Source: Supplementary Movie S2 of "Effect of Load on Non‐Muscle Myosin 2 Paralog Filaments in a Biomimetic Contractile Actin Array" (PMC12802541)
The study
The authors rebuild an ordered actin array from purified proteins, without cells. Formin is bound to parallel lines 100 µm apart on a passivated coverslip and grows actin filaments from them, with barbed ends held at the lines and pointed ends extending toward the middle, where filaments from the two lines overlap with opposite polarity. Pre-formed bipolar myosin filaments are then added, and paralogs are compared.

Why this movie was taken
It shows the array with phosphorylated NM2B filaments, added with ATP and methylcellulose (a crowding agent). Actin (rabbit skeletal muscle, phalloidin-stabilised) is magenta/purple; NM2B is cyan, seen as spots that can be single filaments or stacks of several. Left panel: both channels; right panel: NM2B alone. Judging by the scale, the patterned lines run horizontally near the top and bottom of the view. TIRF microscopy, 30 °C; 61 frames, clock 00:00 to 02:00 (read as h:min, so about 2 min per frame). Scale bar 20 µm.

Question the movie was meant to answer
How do the actin array and the NM2B filaments on it behave over time?

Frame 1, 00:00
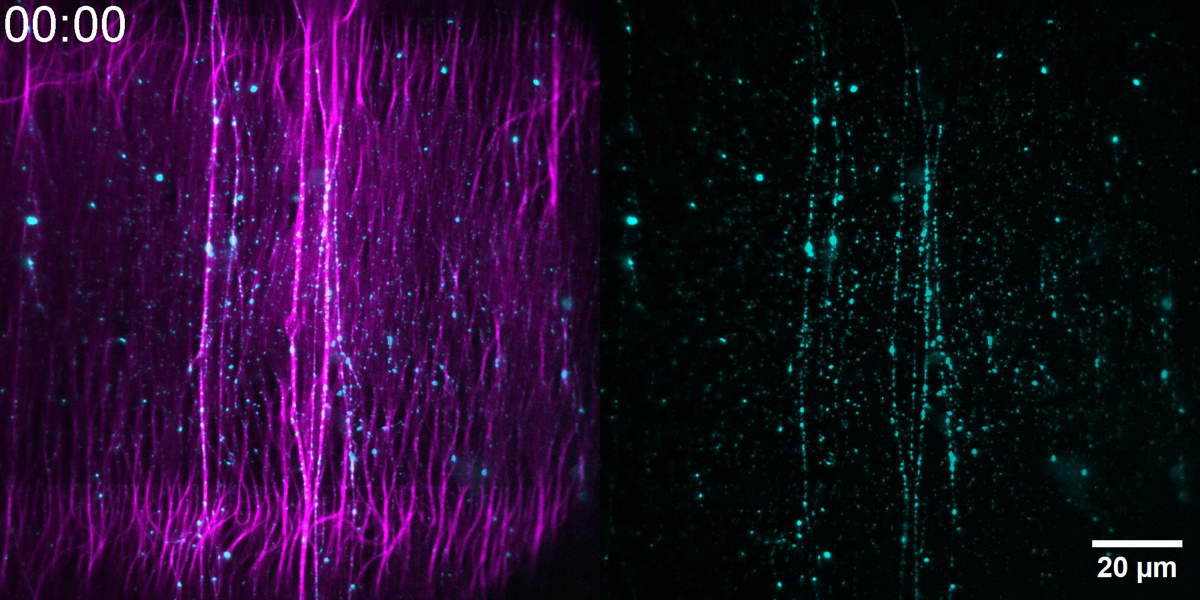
This is a stripped-down contractile system in which geometry sets the direction of motor work. Formin holds actin barbed ends at two lines, so the filaments share one polarity near each line and overlap with opposite polarity midway. Phosphorylation activates NM2B, whose bipolar filaments carry motor heads at both ends that use ATP to walk toward barbed ends. On same-polarity actin, a filament should travel toward the nearby line. In the overlap its two ends should pull toward opposite lines, sliding the actin or, since the barbed ends are anchored, stalling under tension. The movie asks how motors and array rearrange each other over two hours.

At the start the array is well aligned but already uneven. Actin forms a lawn of fine, roughly parallel filaments or thin bundles, with curved, splayed bundles near the lines and a few thick bundles spanning the gap. Methylcellulose crowding probably promotes this bundling, and the myosin may add to it. NM2B is already bound, scattered through the interior and beaded along the long bundles, with fewer spots near the lines. The brightest spots are probably stacks or aggregates. The straight bundles could be under tension and the bent ones slack, but a single frame cannot show force or movement.

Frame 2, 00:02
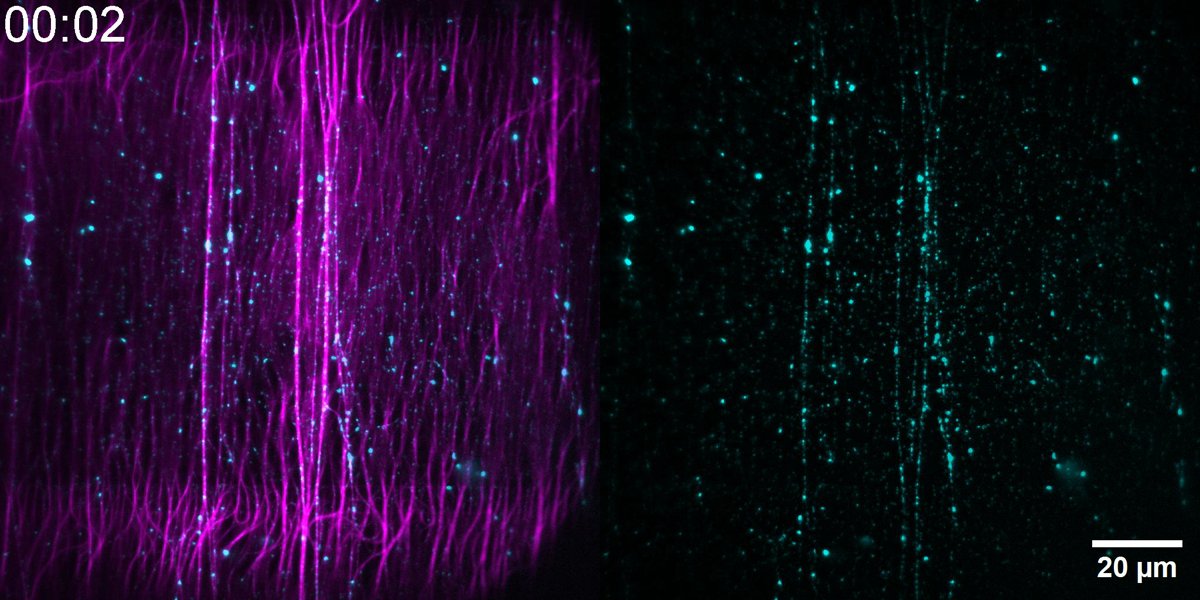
The NM2B-decorated bundles spanning the gap are pulling taut. Two minutes ago the left long bundle was kinked where a side branch met it, and its thick neighbour had a knot and a bend. Now both run nearly straight, and only a thin strand remains at the branch. Two causes fit. Bipolar NM2B filaments may be pulling on opposite-polarity actin within each bundle, taking up slack because the formin-held ends resist. But the solution that carries the myosin has only just been added, and the authors report that this addition itself straightens actin along the flow direction. Crowding could also zipper loose side strands into the bundle. Two frames cannot rank these.

The curved bundles near the lines barely change, perhaps because they lack an opposing partner to pull against. A thin strand now links the central bundle to a beaded neighbour, so some connections run sideways. Many small NM2B spots are rearranged but cannot be matched individually, so directed walking is not established. That is expected: single NM2B filaments walk at about 43 nm/s on actin [PMC5829915], or some 5 µm between frames. Several of the largest NM2B clusters stay nearly in place, as expected for stalled or stuck stacks.

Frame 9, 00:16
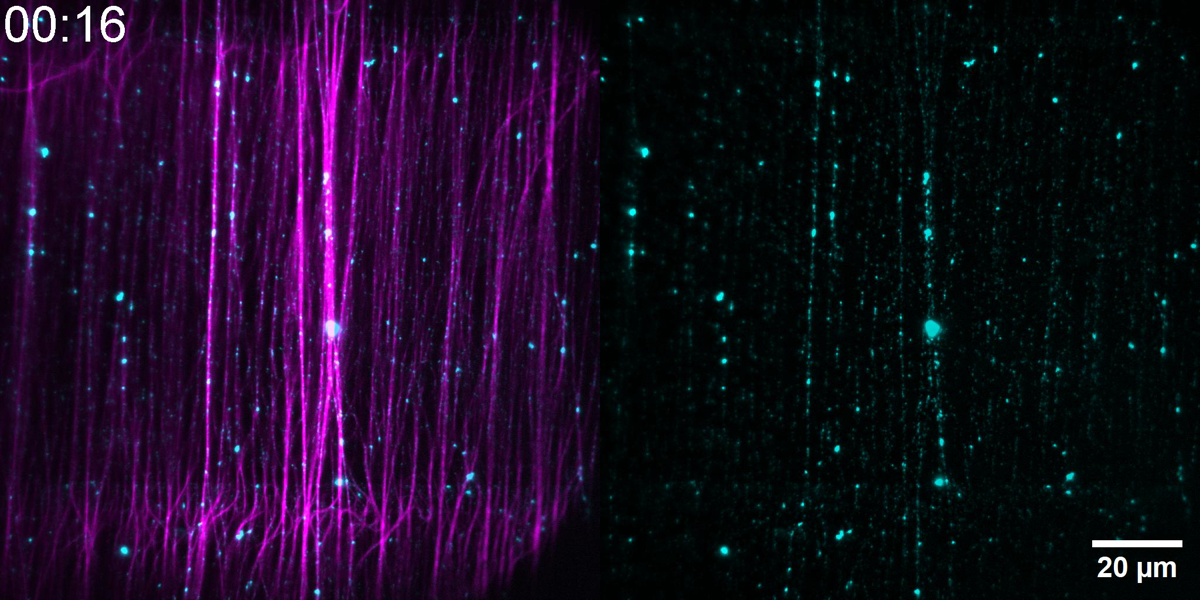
The array is reorganising from a loose lawn into discrete, near-straight parallel bundles that span much of the gap. NM2B filaments probably draw overlapping filaments together and take up slack against the formin anchors, while methylcellulose favours side-by-side packing and flow from the added solution may still align the actin. Curved bundles near the upper line have largely straightened, and some near the lower line remain bent. This corrects my suggestion that they lacked a partner to pull against: many probably became connected across the overlap.

NM2B also starts gliding to the lines. Most clusters just inside the upper line, and most just outside the lower one, creep at about 2–3 nm/s toward those barbed ends, and a faint spotted NM2B band is now visible along the lower line. Most clusters elsewhere in the gap move the same way, even in the lower half, where this leads away from the nearer line. Barbed-end walking alone cannot explain that; the actin itself may be shifting.

In the centre, neighbouring strands zipper into a thicker bundle. NM2B there concentrates into fewer, brighter clusters while fine spots thin out, consistent with coalescence, though detachment or bleaching could contribute. The largest cluster landed from solution: it appears as out-of-focus haze at 00:06 and is sharp on the bundle by 00:08.

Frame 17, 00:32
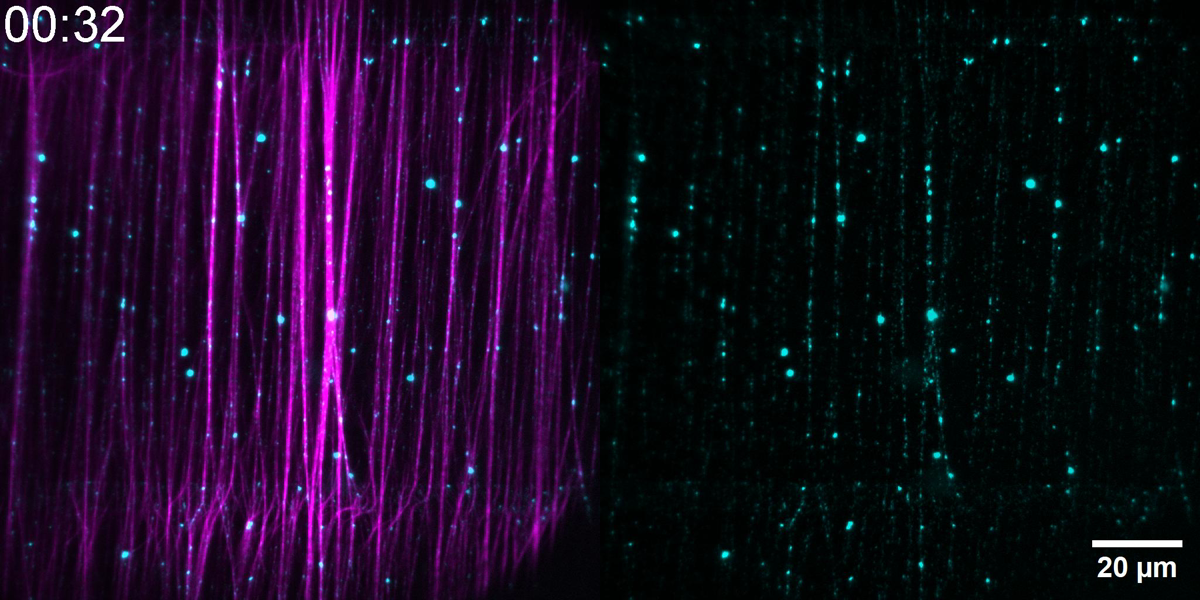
NM2B is gliding toward one line and collecting there, while the actin bundles keep straightening and compacting. Several clusters near the upper line travel about 2–6 µm, reach its inner edge and slow or stop there, as motors should on reaching anchored barbed ends. A cluster that lands beside a thin bundle at 00:22 moves about 5 µm in 10 min (roughly 8 nm/s) the same way. In other work, methylcellulose makes NM2B filaments so processive that most collect at actin filament ends [PMC5829915].

But about four in five traceable clusters move toward the upper line, wherever they are. In the central bundle the largest moves about 3 µm, and one near the lower line about 6 µm inward, away from that line's barbed ends. These probably walk on opposite-polarity filaments or ride on shifting actin. Clusters already parked on the lines stay put, which rules out stage drift, although residual flow on the bundles is still possible. All this is much slower than the 43 nm/s of unloaded filaments [PMC5829915], so the clusters are probably loaded or carried.

Fine NM2B spots keep thinning while bright clusters arrive, some preceded by out-of-focus haze, so landing from solution contributes to the coarsening.

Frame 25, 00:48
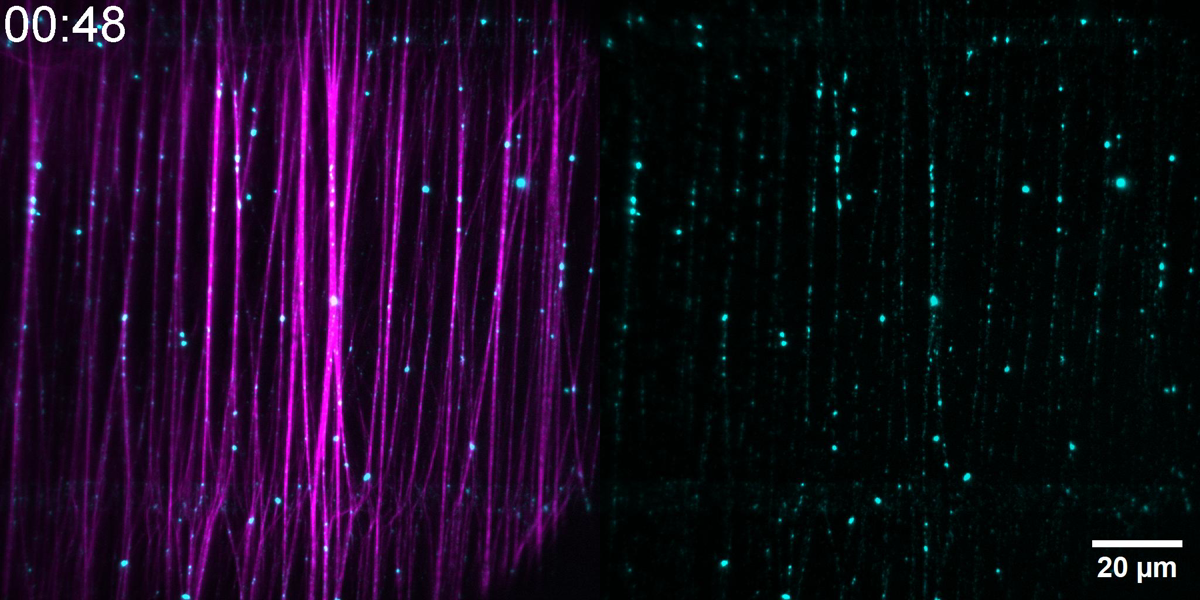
The upper half of the array is reversing. Clusters there had been creeping out toward the upper line; now many stop, and several left of centre turn back and move about 2–4 µm toward the middle. Clusters in the lower half keep moving inward: in the central bundle, the largest and the one nearer the lower line each creep about 3–4 µm (roughly 3–4 nm/s). The array is therefore changing from one-way motion to convergence from both sides, probably because the bundles have become taut and connected enough for opposing NM2B pulls to draw clusters together. A one-way flow or simple walking to the nearest barbed ends would not produce this reversal.

Sites of convergence differ between bundles. Higher on the central bundle, the lowest bead of a row advances about 3 µm while the top bead barely moves, so the row shortens. On a bundle to the left, a cluster already below the middle shifts about 3 µm farther toward the lower line, toward other clusters that hold their place or creep up. Clusters parked on the lines stay there.

Below the largest cluster, the forked actin strands lie closer together, consistent with continued zippering. New clusters still arrive: one on the right side appears as haze at 00:46 and is in focus by 00:48, so bright-cluster number partly reflects landing from solution.

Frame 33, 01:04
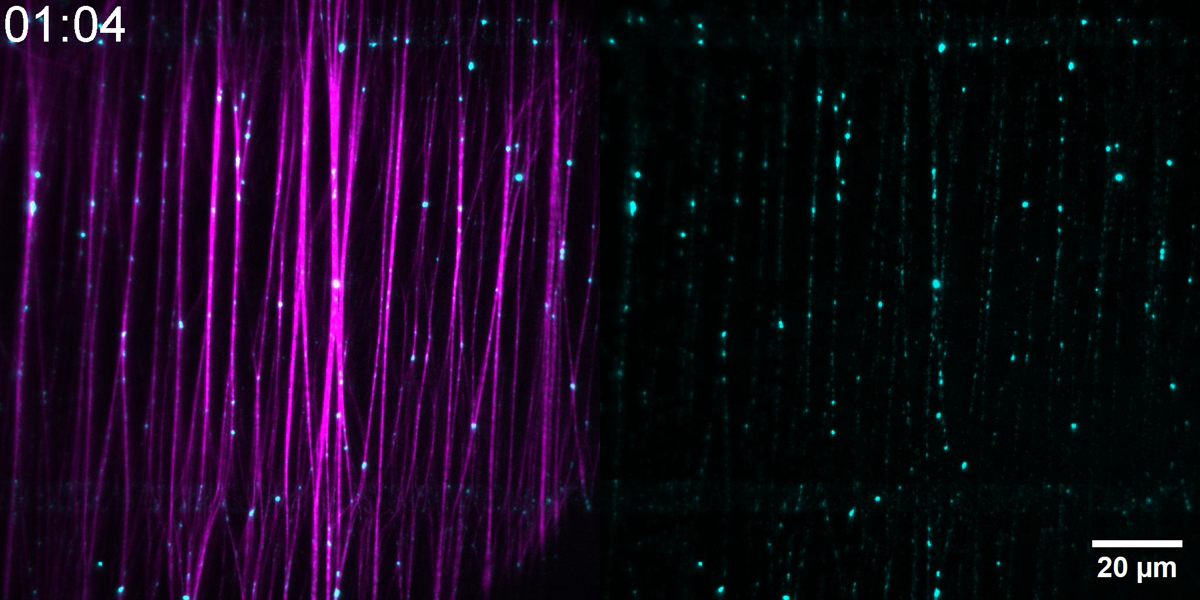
NM2B clusters are now converging from both sides of the gap, as expected for contraction across the antiparallel overlap. Lower-half clusters lead: several move 3–5 µm inward, and on the central bundle the lower cluster moves about 5 µm and the largest about 4 µm (roughly 4–5 nm/s). The upper half is slower and more mixed, but a cluster right of centre moves about 3.5 µm the opposite way. A left-hand cluster that still moves toward the lower line is approaching neighbours on its own bundle, so each bundle has its own site of convergence rather than one shared midline.

The actin is beginning to follow. Its signal falls by nearly a fifth on the lower line and by about a tenth just inside the upper line, but rises slightly in the middle while the total in the gap holds steady. Uniform bleaching would not do that, so some actin is probably being drawn inward with the motors. Main bundles persist without visible rupture.

NM2B coalescence is now directly supported: a close pair left of centre becomes one spot, and neighbouring clusters on the far-left bundle join. New clusters also appear near the upper line, probably landing from solution.

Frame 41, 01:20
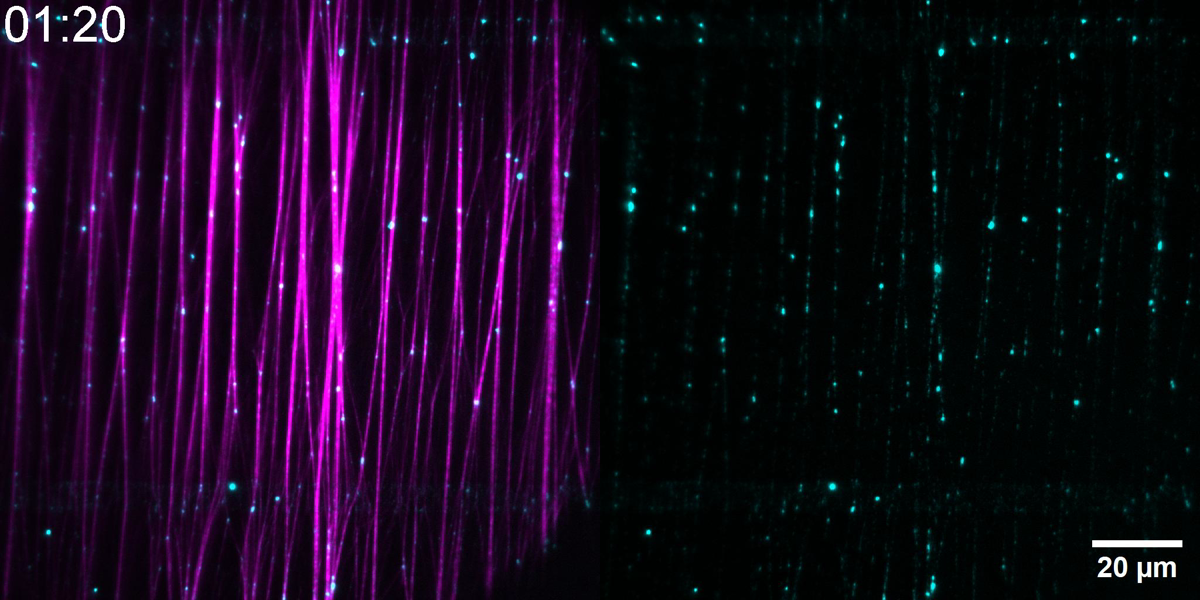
The bundles are still contracting slowly, and the actin is moving as well as the motors. Its signal drops by about a fifth on the lower line and by about a tenth just inside both lines, yet rises by about 5% across the middle, with the gap total almost unchanged. Some NM2B is therefore probably riding on actin that is being drawn inward, although walking on long opposite-polarity filaments may add to it.

On the central bundle, the largest NM2B cluster moves about 3.5 µm to near the middle of the gap, while the two clusters below it move about 6 µm (roughly 6 nm/s), so the three are converging. Elsewhere, lower-half clusters commonly move 3–5 µm inward, and several upper-half clusters move about 2.5–3.5 µm the opposite way. This graded, two-sided convergence fits contraction better than one-way drift. Clusters on the lower line barely move; they may sit on short anchored filaments or be stuck to the pattern.

On the right, a close NM2B pair fuses by 01:10, and on the far left a small cluster closes on a large stationary one. Other bright clusters still land: one right of centre is hazy at 01:14 and sharp on its bundle by 01:18, and another appears directly on the lower line by 01:20. Coarsening therefore still combines coalescence and landing.

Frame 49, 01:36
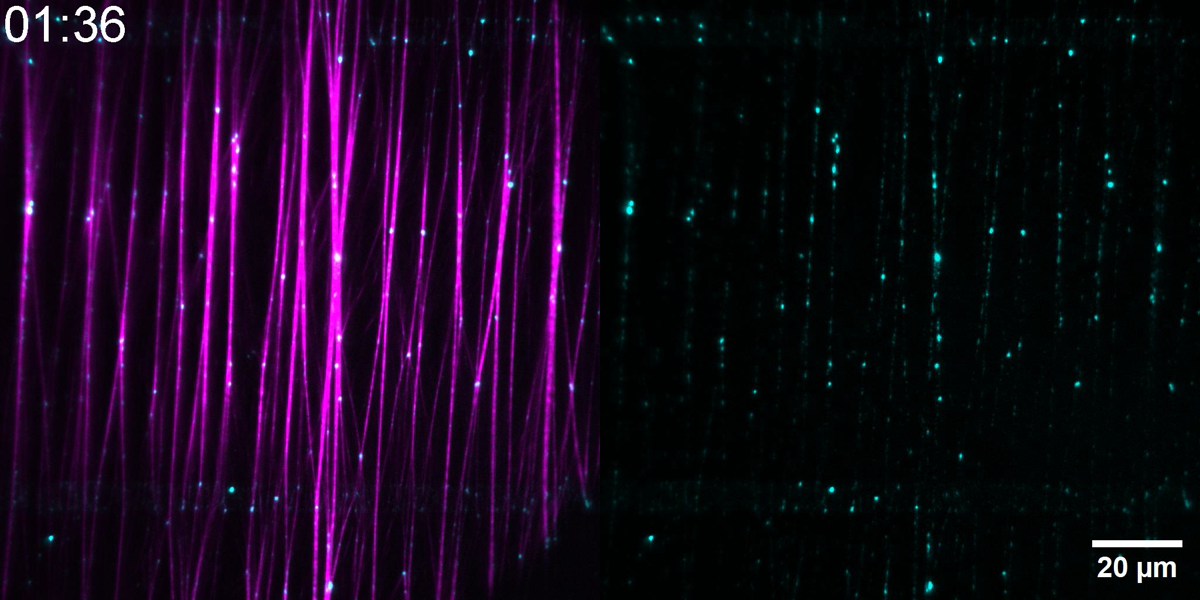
Actin and NM2B are both still gathering in the inner part of the gap. Actin signal falls by about a tenth near both lines and rises by about 8% in the middle, and several bundles now have a bright central stretch that tapers to thin strands toward the lower line. On the central bundle, the largest cluster creeps about 2.5 µm and crosses mid-gap without stopping, while the three below it move about 4–5 µm and close in. Its slight slowing (about 2.6 nm/s, from roughly 3.6) could reflect added load or crowding in the bundle, but mid-gap is evidently not its balance point.

Left of centre, the row of beads in the upper half compacts as its top members move about 4 µm inward, while the lowest cluster on the same bundle rises about 6 µm. That bundle is gathering well above mid-gap, so each bundle settles on its own site, probably set by its local mix of polarities and attachments. Other clusters barely move.

Bundles are also joining sideways: on the right, a large cluster shifts about 2 µm laterally onto its neighbour, probably carried by a zippering strand. Two pairs farther left nearly meet. Conspicuous new landings are few, so clustering here mainly reflects rearrangement of NM2B already bound.

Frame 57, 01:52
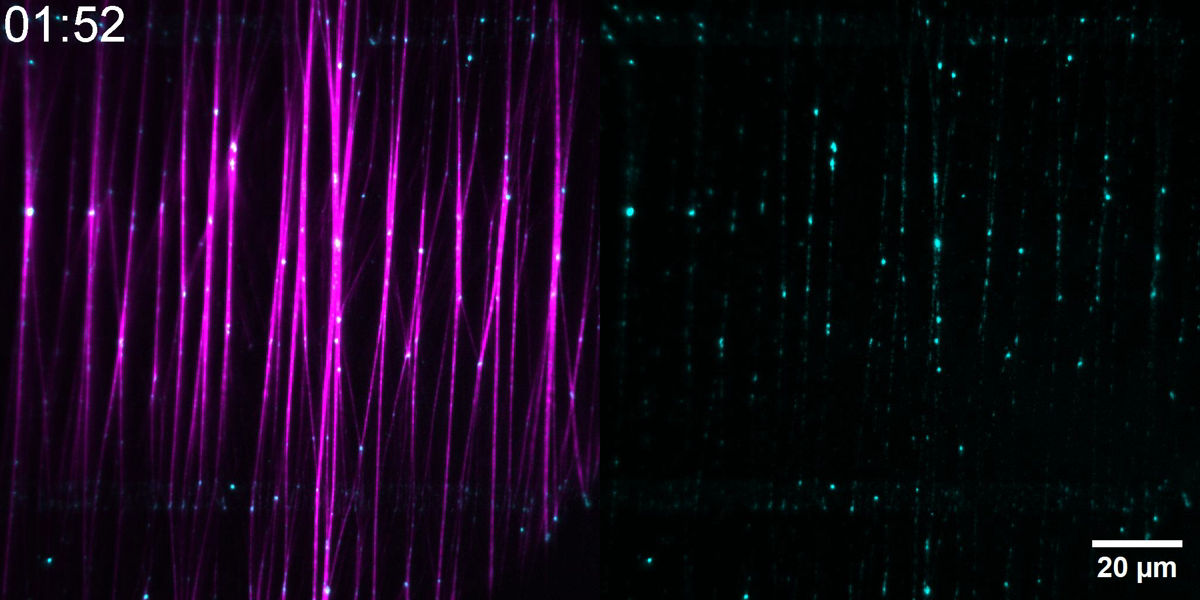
The array is still contracting, and the pull now looks graded along each bundle. On the central bundle the three clusters below the largest move about 4, 5.5 and 6.5 µm, the farthest moving most, so their spacing shrinks. The largest itself moves about 3.5 µm (nearly 4 nm/s) farther beyond mid-gap, so its earlier slowing was temporary; the balance point on this bundle must lie nearer the upper line, if it has one.

The fastest motion is left of centre: the lowest NM2B cluster travels about 12 µm inward (roughly 12 nm/s), closing on its neighbour. Bright actin below it retreats too. This is the extreme case of a general change: actin signal falls by nearly a fifth in the lower quarter of the gap, falls less near the upper line and rises in the middle. Actin is therefore probably being drawn in with the motors. Lifting out of the TIRF field could dim some of it, but NM2B parked on the lower line stays sharp and actin brightens elsewhere. Some filaments have probably slid off, lost or broken their link to the line, leaving thin strands. Above, four beads on this bundle compact to two.

Upper-half clusters on the right move 3–4 µm the opposite way. Close NM2B pairs merge on the two leftmost bundles and at the right, so coalescence dominates, with an occasional new arrival near the upper line.

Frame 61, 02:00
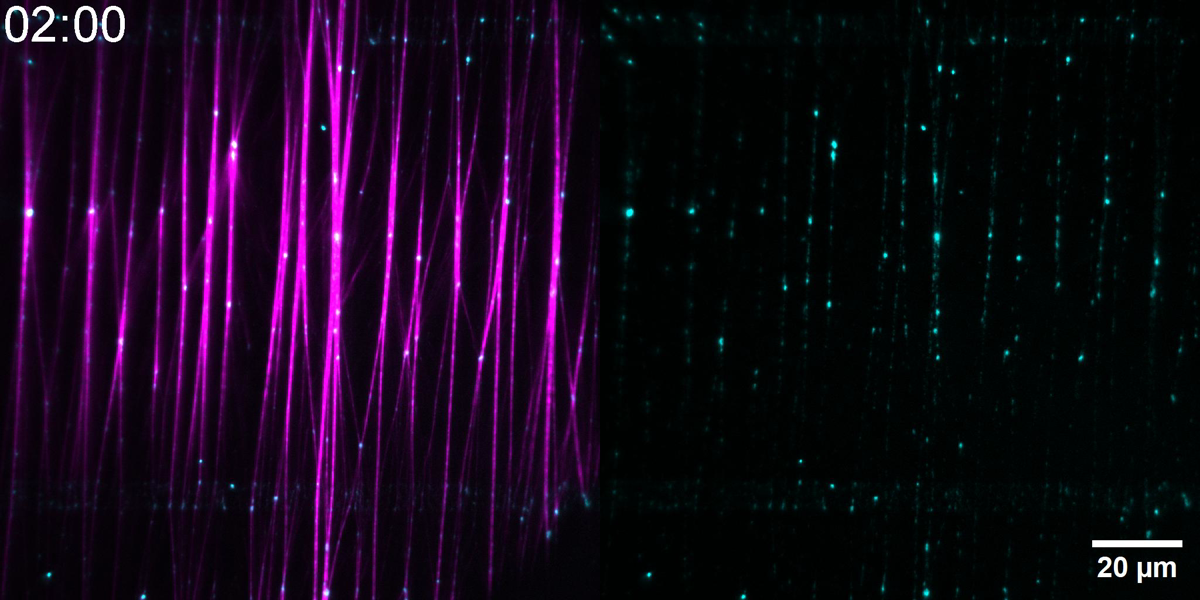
NM2B is still drawing the bundles inward at two hours, with no clear sign of slowing, so ATP and motor activity have probably not run out. On the central bundle, the largest cluster moves a little over 1 µm in 8 min (about 3 nm/s, as before) and those below it about 1–3 µm, the farthest again moving most. Several upper-half clusters on the right move 1–1.5 µm the opposite way.

Left of centre, a close NM2B pair merges by 01:56 and continues inward, covering about 5–6 µm in all (roughly 11 nm/s). The actin below it stays faint and higher up the same bundle two large clusters draw closer beside diffuse, splayed actin, consistent with filaments being gathered there.

Two new NM2B spots appear by 01:54 and then stay nearly still, so landing continues alongside coalescence. Over the movie, NM2B has helped turn a loose lawn into straight bundles that contract without wholesale collapse. Since 00:48, actin has thinned by about a third or more inside both lines and gathered by about a quarter in the middle, so the ends of many bundles have been drawn out or lost, while thin strands still reach the lines and probably resist the pull.

